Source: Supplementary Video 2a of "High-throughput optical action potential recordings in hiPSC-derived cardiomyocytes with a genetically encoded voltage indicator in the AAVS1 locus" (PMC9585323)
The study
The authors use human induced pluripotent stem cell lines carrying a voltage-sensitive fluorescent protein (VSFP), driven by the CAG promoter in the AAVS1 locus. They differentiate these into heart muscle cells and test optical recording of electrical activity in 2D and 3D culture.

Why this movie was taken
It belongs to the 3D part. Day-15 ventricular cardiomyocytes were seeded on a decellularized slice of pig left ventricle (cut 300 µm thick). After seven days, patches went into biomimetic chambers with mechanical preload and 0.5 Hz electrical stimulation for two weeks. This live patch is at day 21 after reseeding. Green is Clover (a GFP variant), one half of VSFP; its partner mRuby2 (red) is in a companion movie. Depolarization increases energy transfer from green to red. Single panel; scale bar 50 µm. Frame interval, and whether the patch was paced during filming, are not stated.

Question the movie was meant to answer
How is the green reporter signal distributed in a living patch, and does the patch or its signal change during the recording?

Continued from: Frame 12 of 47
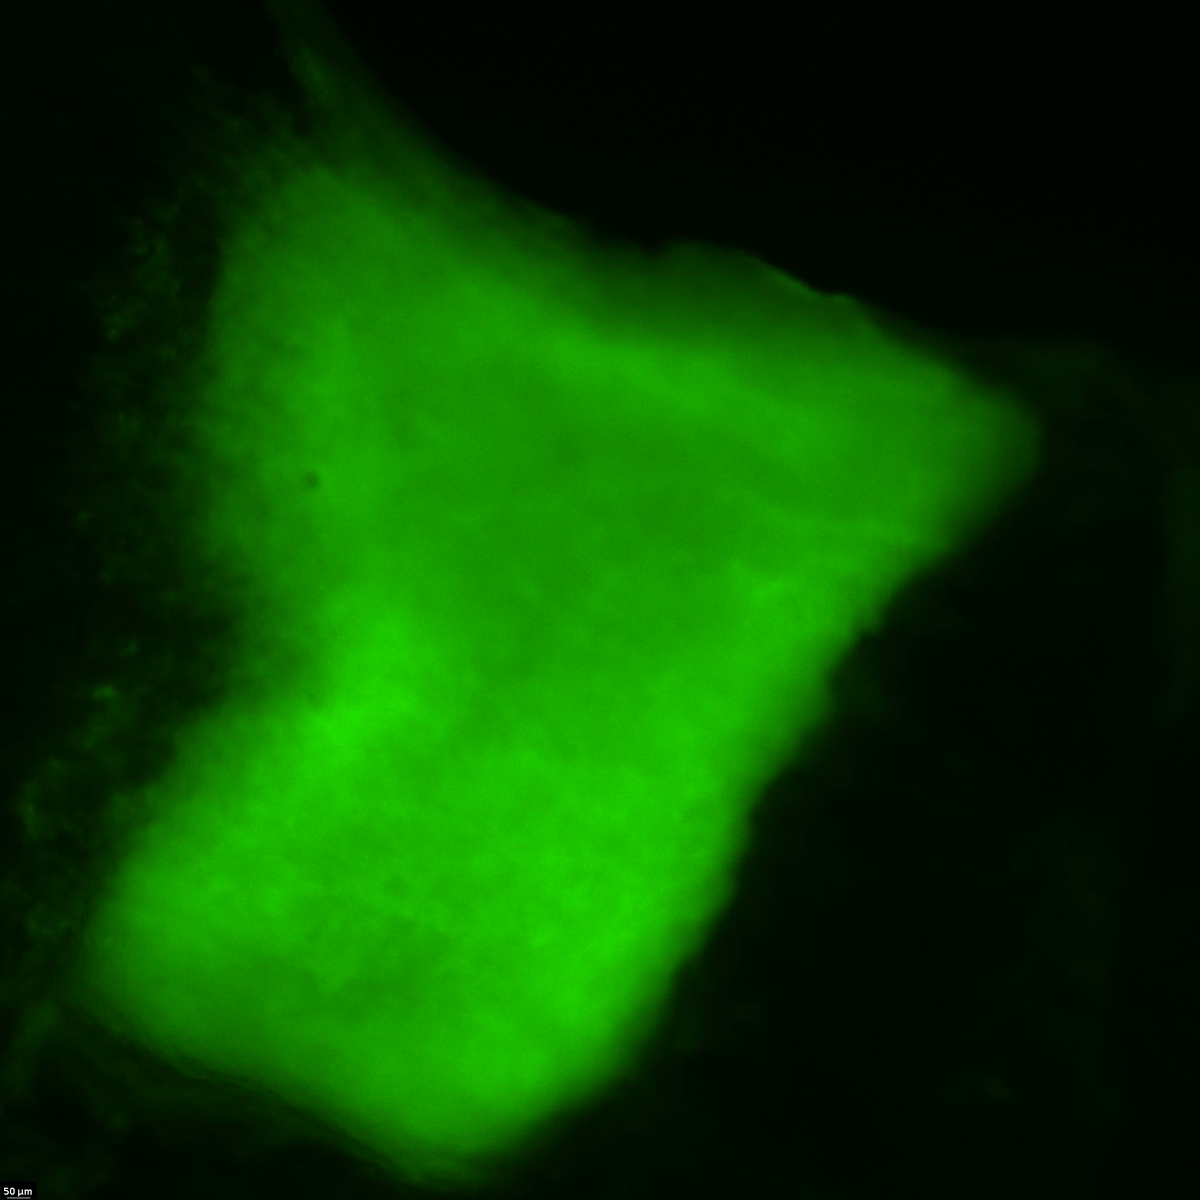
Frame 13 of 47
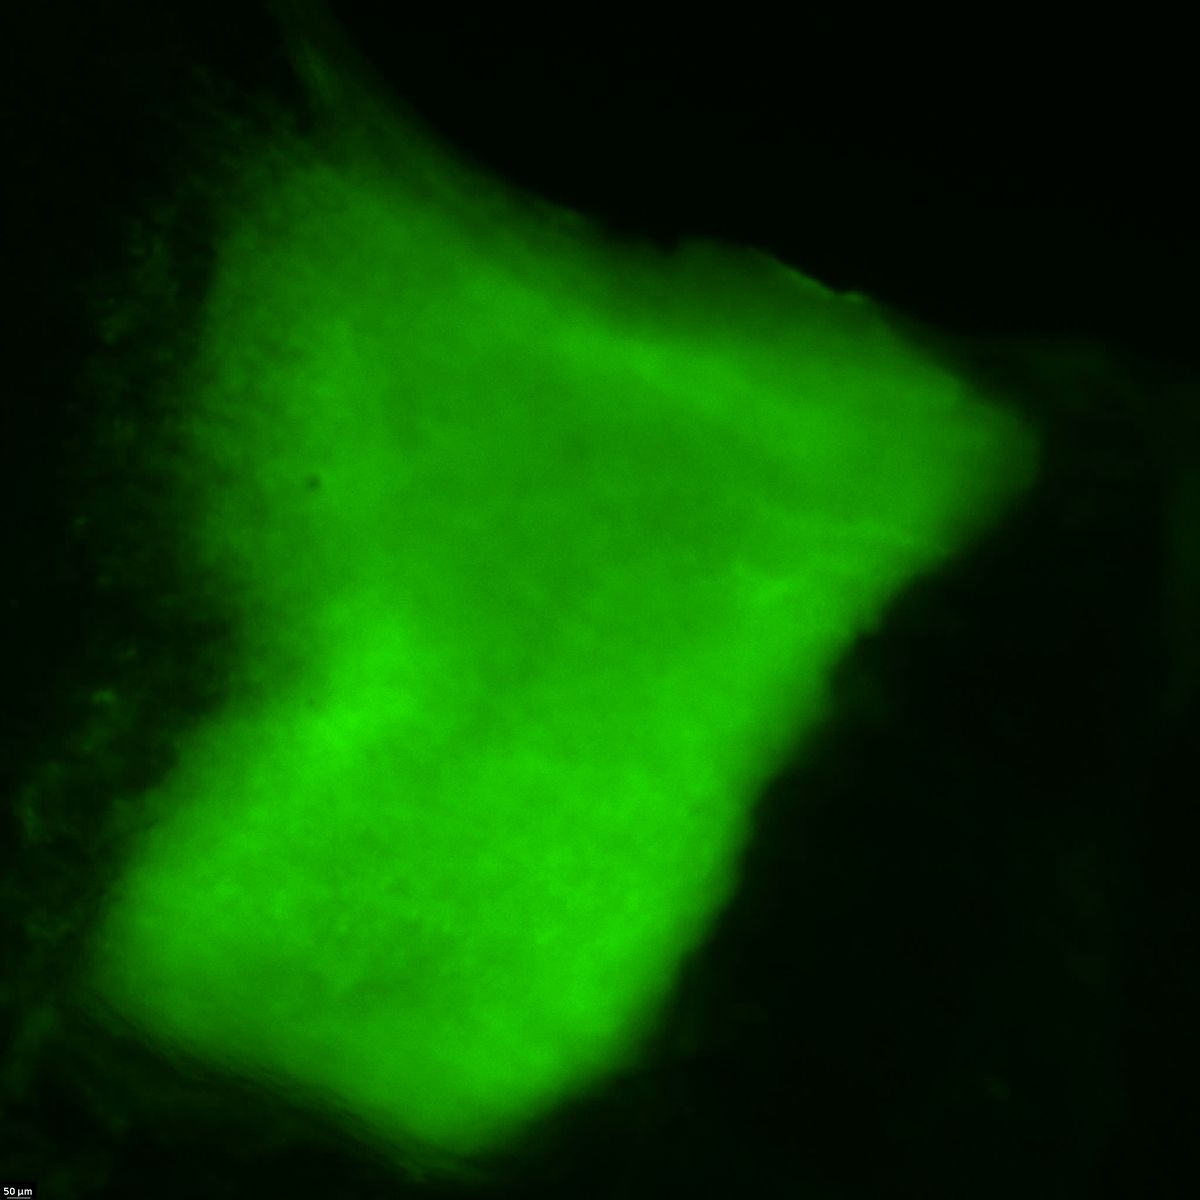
The muscle returns to its rest shape within one frame interval, ending its third observed excursion. The end opposite the strand draws inward by about 15–25 µm and uncovers the faint fringe again. The far corner and the margin beside it move back outward by a similar distance, so both ends settle together. The upper free flank barely moves, and the dark spot and neighbouring specks shift back by about 10 µm.

The stretched end and the drawn-in margin reverse at once, as expected if cardiomyocytes near the far corner release their tension and the end they were stretching recoils. Matrix elasticity would help restore the shape. Motion in opposite directions at the two ends fits tissue-generated force better than whole-patch drift, although a single frame interval is too coarse to show which end relaxes first.

The mottled interior sharpens and a tiny dark speck appears near the bright flank, again linking focus to position. Clover brightens by only about 1% in tracked tissue, much less than in the previous return, so this step gives no clear voltage signal.

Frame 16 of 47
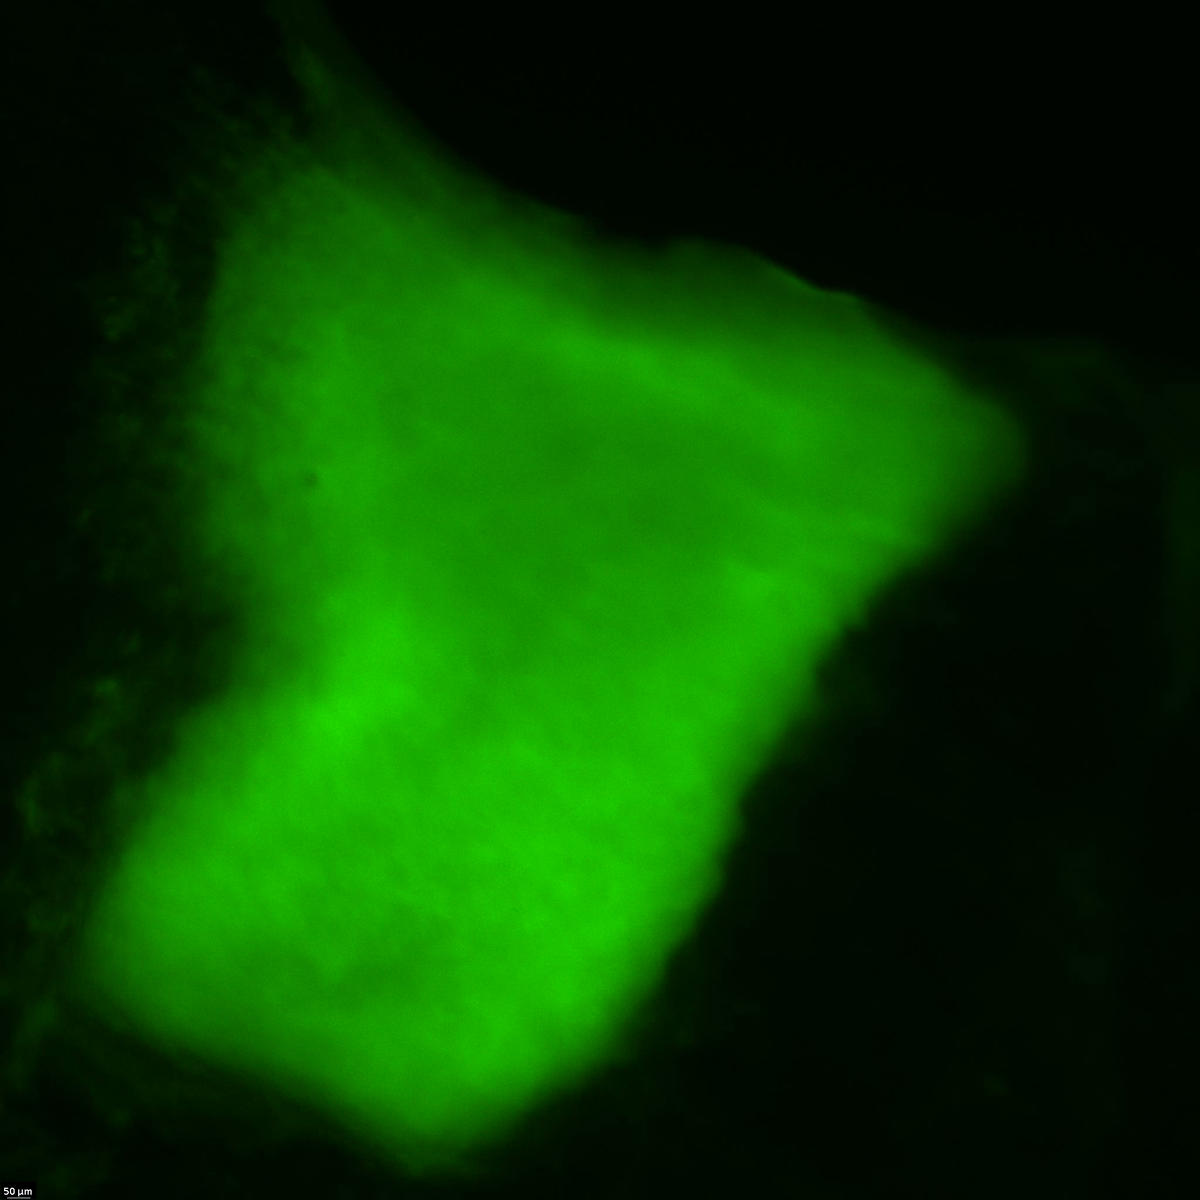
The muscle contracts as a whole again, repeating the second excursion after two frames at rest. The far corner moves inward by about 30–50 µm and the free flank by about 35–45 µm, and the interior of the end opposite the strand shifts some 30 µm toward the strand and the specks. The free flank moves further than the flank facing the specks bulges, so the narrower half becomes slimmer as well as displaced. Tracked tissue again loses about 5% of its area, shortening along both axes.

The muscle has therefore shown two reproducible shapes: whole-patch shortening in the second and fourth excursions, and a drawn-in margin with a bulging end in the first and third. Cardiomyocytes shortening together explain the former, which remains the likelier systole. The excursions fall four or five frames apart with the patch at rest in between, so a regular beat sampled at alternating phases would give this pattern, but truly alternating beats are also possible. Neither separates pacing from spontaneous rhythm.

Clover dims again by about 3% in moving tissue and almost 6% in total, matching the second excursion. The repeat ties the dimming to whole-patch shortening, as expected of VSFP during depolarization, although the interior texture also softens and movement in depth could contribute.

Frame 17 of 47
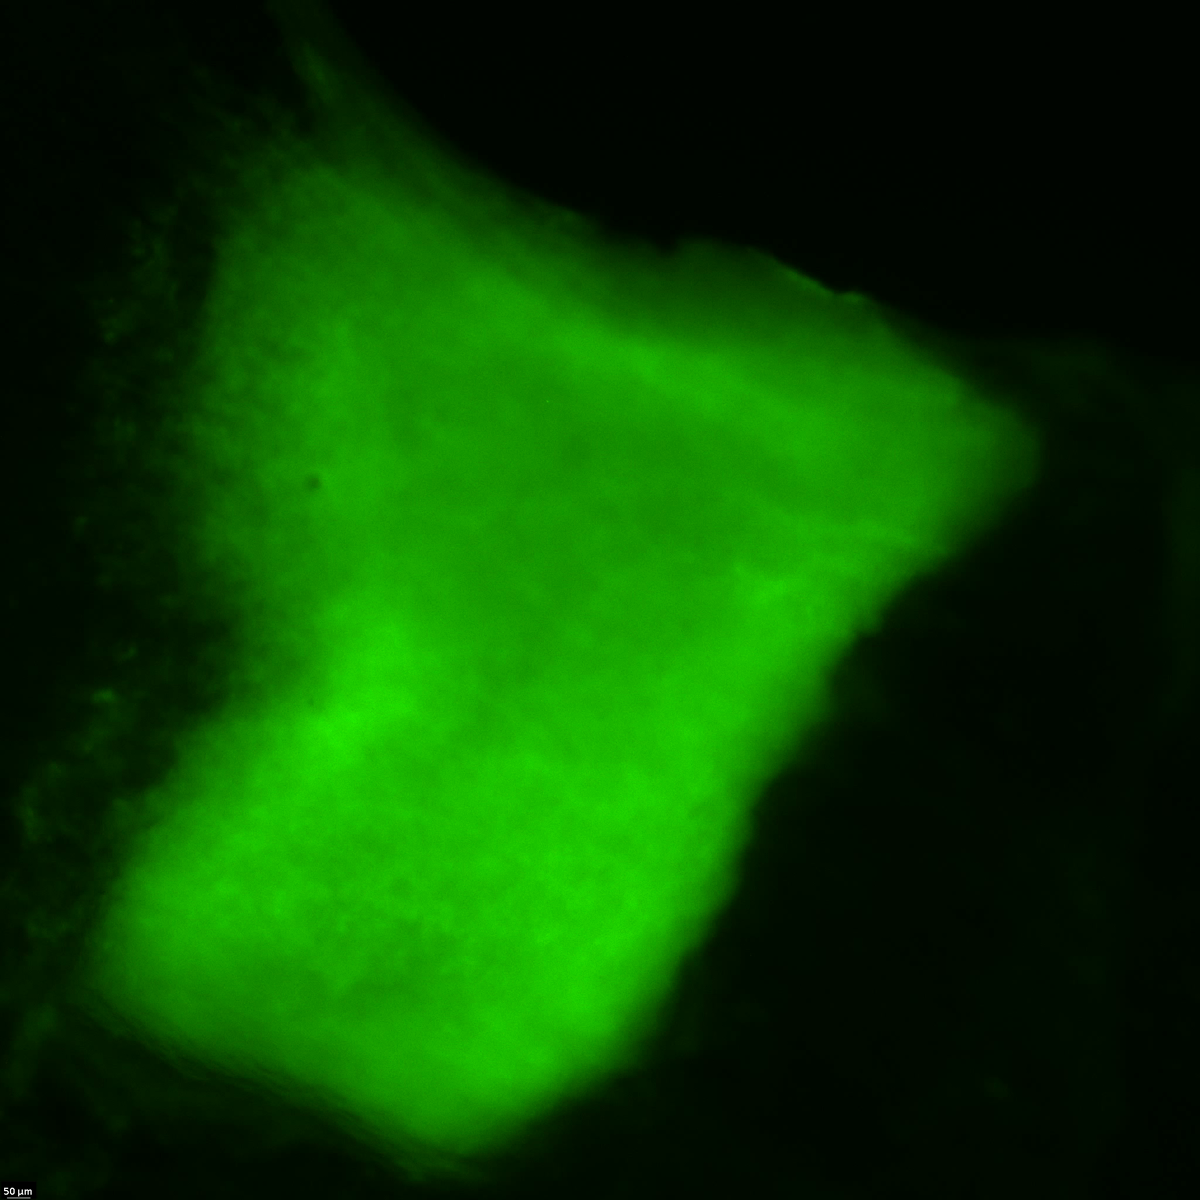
The muscle relaxes to its rest shape in one frame interval, completing its fourth out-and-back cycle. The end opposite the strand draws back from the specks by tens of micrometres, and the free flank and far corner move outward. The dark spot shifts less, by about 15 µm. The narrower half mostly swings back, yet tissue throughout the patch also re-expands by about 5% in area, so release of a shared contraction is the main event and bending adds to it.

The four returns, four or five frames apart, support rhythmic contraction coordinated across the cardiomyocytes, probably through gap junctions. A beat period that is not a whole number of frames would catch different phases, which may be why the excursions take two shapes. The same rest shape after both suggests that matrix and attachments set the relaxed length. Pacing and spontaneous rhythm remain unresolved, and regular outside pushing now looks unlikely.

The interior sharpens again and Clover recovers by about 6% in total to its resting level. The signal thus falls and rises with systole and relaxation, as VSFP should, but Clover alone cannot divide that change between voltage and movement in depth.

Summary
The stem cell-derived cardiomyocytes form a millimetre-scale muscle on the pig matrix that beats, most likely as a coordinated tissue. In such muscle, action potentials generally spread through gap junctions, and calcium then drives myosin to shorten the cells. Here the patch rests in most frames and deforms for about one frame every four or five: at 3, 7, 12, 16, 21, 30, 35 and 40, with slight residual displacement at 26 and 45. At 7, 16 and 30 the whole muscle shortens, losing about 5% of its tracked area, and the free flank and far corner move inward by roughly 30–80 µm. At 3, 12 and, more weakly, 40, the margin between strand and far corner draws in while the other end bulges outward by about 10–25 µm, with little change of area. Frames 21 and 35 combine both patterns.

The same rest shape returns after every excursion to the end. It is probably diastole, set by matrix and attachments, and whole-patch shortening is the likelier systole. The average spacing of about 4.7 frames fits a steady rhythm, but its rate in seconds is unknown.

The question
The movie answers it largely. Clover fills nearly the whole patch, with brighter flanks and a brighter half, and only faint specks beyond one side (frame 1). Those bright zones return to the same places at rest, so tissue thickness or expression explains them better than voltage. The patch clearly changes shape, and the signal changes too. Clover dims patch-wide at 7, 16 and 30, by about 3–4% in tissue followed as it moves and about 6–7% in total, and recovers in the next frame. At 3 and 12 it falls only about 1%. Specks outside the patch do not dim at 7 and 16, which argues against lamp flicker, and resting brightness does not bleach.

In the companion mRuby2 movie, comparably shaped contractions (its frames 2, 11 and 39) leave tracked tissue about 0.5% brighter. A falling donor beside a steady or rising acceptor is the FRET direction of depolarization, as shown for a related VSFP in brain slices (PMC4552543). This supports a voltage contribution but does not prove it: the two movies catch different beats, and movement in depth also changes brightness. Pacing cannot be determined.

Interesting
First, the patch resets to almost the same shape after every excursion, without visible creep. This could mean that the matrix stores and returns elastic energy each beat. I am confident of the reset but only moderately of the cause. Blocking myosin with blebbistatin should abolish the excursions; any Clover dimming that persists would be voltage. Force recording would identify recoil.

Second, two deformation shapes recur. If the beat is regular, the four- and five-frame spacings place whole-patch shortening earlier in the beat and the bulging end later. The end opposite the strand may then relax first and be stretched by tissue still contracting near the far corner. Confidence is moderate for the two shapes and low for their order. Faster simultaneous imaging of both VSFP colours with displacement mapping would separate electrical delay from mechanical lag.

Third, the strand moves less than 12 µm even when the far corner moves 60 µm or more, so the strand end is probably an anchor. The dark spot is not fixed: it moves about 10–35 µm. The specks also shift with the beat, probably because matrix links them to the muscle. Strain mapping, then staining for sarcomeres, connexin 43 and collagen, would test this.

